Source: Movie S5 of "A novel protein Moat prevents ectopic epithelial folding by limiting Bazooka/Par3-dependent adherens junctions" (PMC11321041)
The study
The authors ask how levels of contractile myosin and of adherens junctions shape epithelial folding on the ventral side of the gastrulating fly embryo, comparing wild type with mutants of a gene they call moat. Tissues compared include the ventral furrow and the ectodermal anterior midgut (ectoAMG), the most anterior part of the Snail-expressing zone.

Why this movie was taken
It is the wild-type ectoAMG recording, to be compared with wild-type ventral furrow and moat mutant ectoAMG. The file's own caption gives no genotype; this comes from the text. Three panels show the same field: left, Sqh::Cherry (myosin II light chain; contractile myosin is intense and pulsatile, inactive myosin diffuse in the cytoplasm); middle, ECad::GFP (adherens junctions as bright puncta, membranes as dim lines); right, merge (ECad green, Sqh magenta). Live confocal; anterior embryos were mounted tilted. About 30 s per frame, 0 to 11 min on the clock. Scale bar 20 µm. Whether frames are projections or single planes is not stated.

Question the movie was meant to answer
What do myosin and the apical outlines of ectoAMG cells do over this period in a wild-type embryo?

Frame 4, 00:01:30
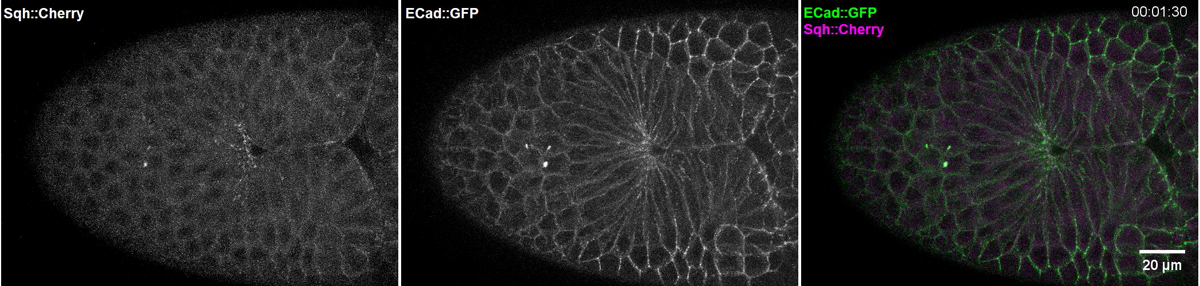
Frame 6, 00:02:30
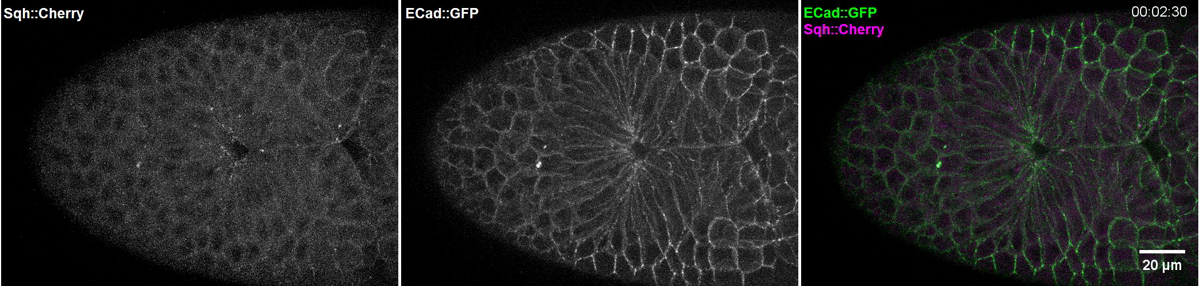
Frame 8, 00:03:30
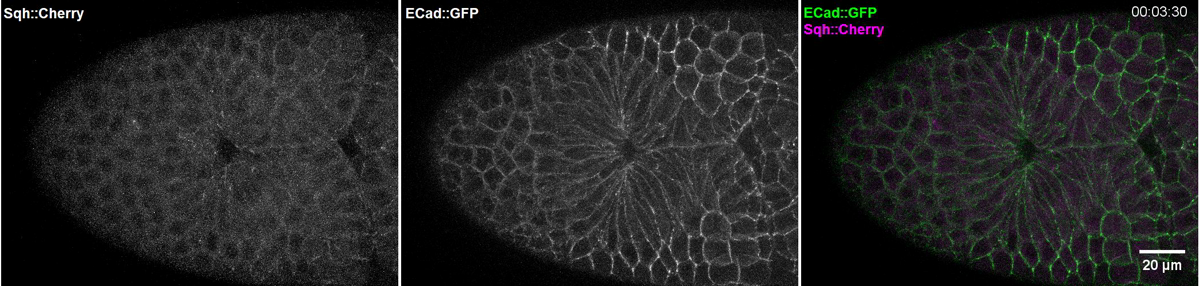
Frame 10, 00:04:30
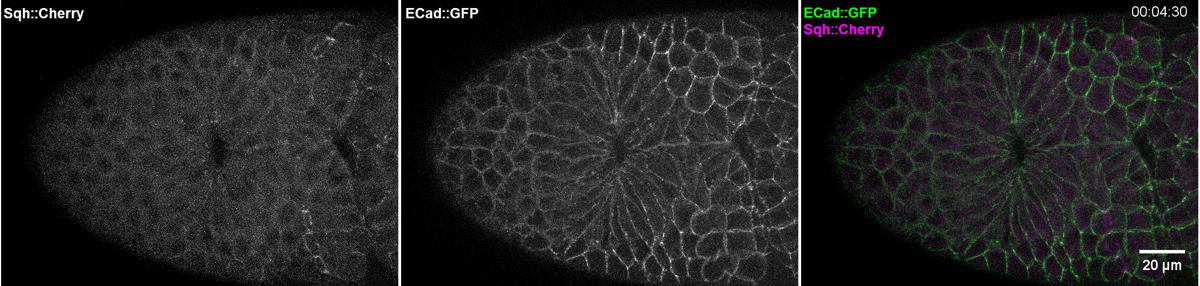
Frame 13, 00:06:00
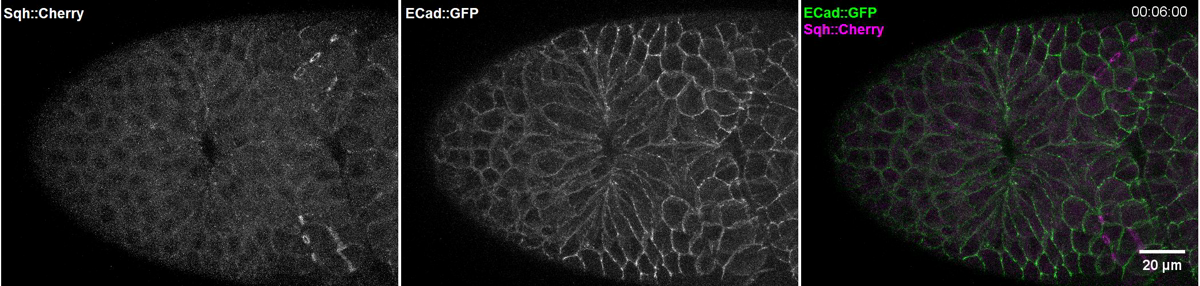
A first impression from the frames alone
The pit keeps moving headward and changing shape after its visible myosin mesh has thinned. Seen: the compact myosin mesh is strongest in frames 1-3 and reduced to spots by about frame 6, yet the pit keeps moving headward, slowing until about frame 17, while the embryo tip stays put and the seam behind it lengthens. Known: apical myosin pulling on junctions drives ventral furrow folding. Inference: the later advance may be driven by tissue pushing from behind, by contractile apices hidden below this plane, or by successive cells entering a fold that closes from back to front. The last would be a travelling fold front rather than a fixed set of constricting cells. A tilted fold crossing the plane is the main trivial explanation.

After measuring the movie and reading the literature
Fly ventral furrow's front end drifts headward
In this one embryo the dark pit is the front end of the fly's belly furrow, not the gut patch ahead of it; it slides about 18 µm farther headward, slowing, after its bright myosin has thinned, and much of that motion is shared with the tissue beside it.

What could not be tested. There is one wild-type embryo and no volumes or cuts, so the cause of the motion is open.

What moves. The pit travels about 25 µm headward between frames 4 and 17 while the tip stays fixed. Bright myosin around it falls from about 11% of pixels in frames 1-3 to 4.5% at frame 6 and about 1% by frame 10, with a small return to 2% in frames 17-19. About 18 µm of travel follows frame 6. The observation holds, but the pit slows as the mesh fades, from about 7 to 2 µm/min, and the seam stops lengthening by frame 12-13.

What the pit is. It is the front end of the ventral furrow. The paper says wild-type ectoAMG lies ahead of the Y-shaped furrow end and goes in 25-30 min after closure; Figs 1D and 3B agree. Movie S4, the wild-type ventral furrow, matches the first 19 frames of S1 (5 of 5 sampled frames), and S5 matches S1 from frame 21 (7 of 7). The mesh in S5 is the tail of that furrow's myosin. It follows that there are 0 independent wild-type repeats among five movies opened.

How the tissue moves. From frame 6 to 17, 7 of 8 lateral patches level with the pit move at least half as far as it does (46-78%), and tissue ahead moves less, so the field in front shortens. Much of the advance is therefore shared motion. Against this reading, the pit outruns lateral tissue by 9-22 px, and 6 of 11 patches starting 20 px ahead at frame 4 are overtaken, although only 1 of 11 from frame 6 and none on the midline. A moving-front component is real. Midline tissue just behind keeps pace (3 of 3), but the rear opening moves only 23 px against 41, so the tissue between is stretched until about frame 12. That speaks against a simple push from behind and leaves a pull by deep apices open.

What is inferred. Ordinary late furrow closure, with constricted apices going inside, fits best; neither internalization of the myosin nor the force was seen.

What is known. Poleward furrow propagation without a myosin wave and late invagination tolerating myosin loss are published. I found no measurement of this late head-end travel, which is all that is left as new.

Verdict: real, wrongly placed in ectoAMG, largely ordinary.

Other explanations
1. Fold front passing through tissue. For: pit outruns lateral tissue by 9-22 px; 6 of 11 patches overtaken from frame 4; seam grows 16 px in frames 6-16. Against: 1 of 11 overtaken from frame 6, midline 0 of 3 from either start; seam plateaus from frame 12-13 while the pit moves on. As main cause after frame 6, 0.3; as a part, likely. Surface tracking cannot show whether cells actually enter.
2. Contractile apices hidden below the displayed depth still pull. For: apices go inward, signal falls with depth, spots remain at the lips, slowing parallels mesh loss, and stretch behind the pit suits a pull. Against: no direct evidence. 0.5 as a contributor; untested.
3. Pushing from behind (germ band, mitotic domains). For: midline tissue 30 px behind keeps pace (3 of 3), and in frames 9-17 flow traces 50-80 px behind move 26-28 px against the pit's 23.5. Against: the rear opening moves only 23 px against 41 in frames 6-17, and the seam lengthens until frame 12. 0.25 as a contributor; velocity cannot locate force.
4. Tilted fold crossing a cut level. Against: outlines beside and behind really move. Could explain part of the residual; as sole cause 0.05. Projection depth of S5 is not stated in what I read.
5. Drift, bleaching, display. Tip fixed; background down about 15%, mesh about 10-fold. 0.01.

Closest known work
Nearest: PMC9187723 (passages read): ventral furrow forms mid-embryo first and propagates toward both poles although myosin and constriction are uniform. Same: a furrow end advancing poleward. Differs: early furrow depth, not late closure in the head.
PMC8896829 (passages read): late mesoderm invagination tolerates acute myosin inhibition. Differs: induced loss, dorsoventral folding.
PMC9081377 (passages read): lateral ectoderm aids invagination.
PMC12527948 (passages read): mitotic domains and germ-band extension compress the head-trunk boundary.
PMC4846315 (passages read): embryo-scale tissue movements.
PMC11321041 (source): shows the event unmeasured.
Left as new: only the measured late headward travel of the furrow's head end in one embryo.

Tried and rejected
First S4-S1 overlap test found nothing because the template reached outside the shared field; correctly placed patches gave r 0.89-0.97. Null match to the moat movie: 0.10 large patches, 0.29 small. Automatic pit tracker dropped at frames 1 and 17-23. A brightest-column tracker on early S1 was unusable before frame 17. I first judged tissue behind to move with the pit and favoured a push; counting lateral patches and the rear opening showed this holds on the midline only, so I lowered it. S4 mesh area falls 2151 to 985 px (frames 7-19), but this includes closure of the trunk furrow, so it is not used as proof of fading at the head end.

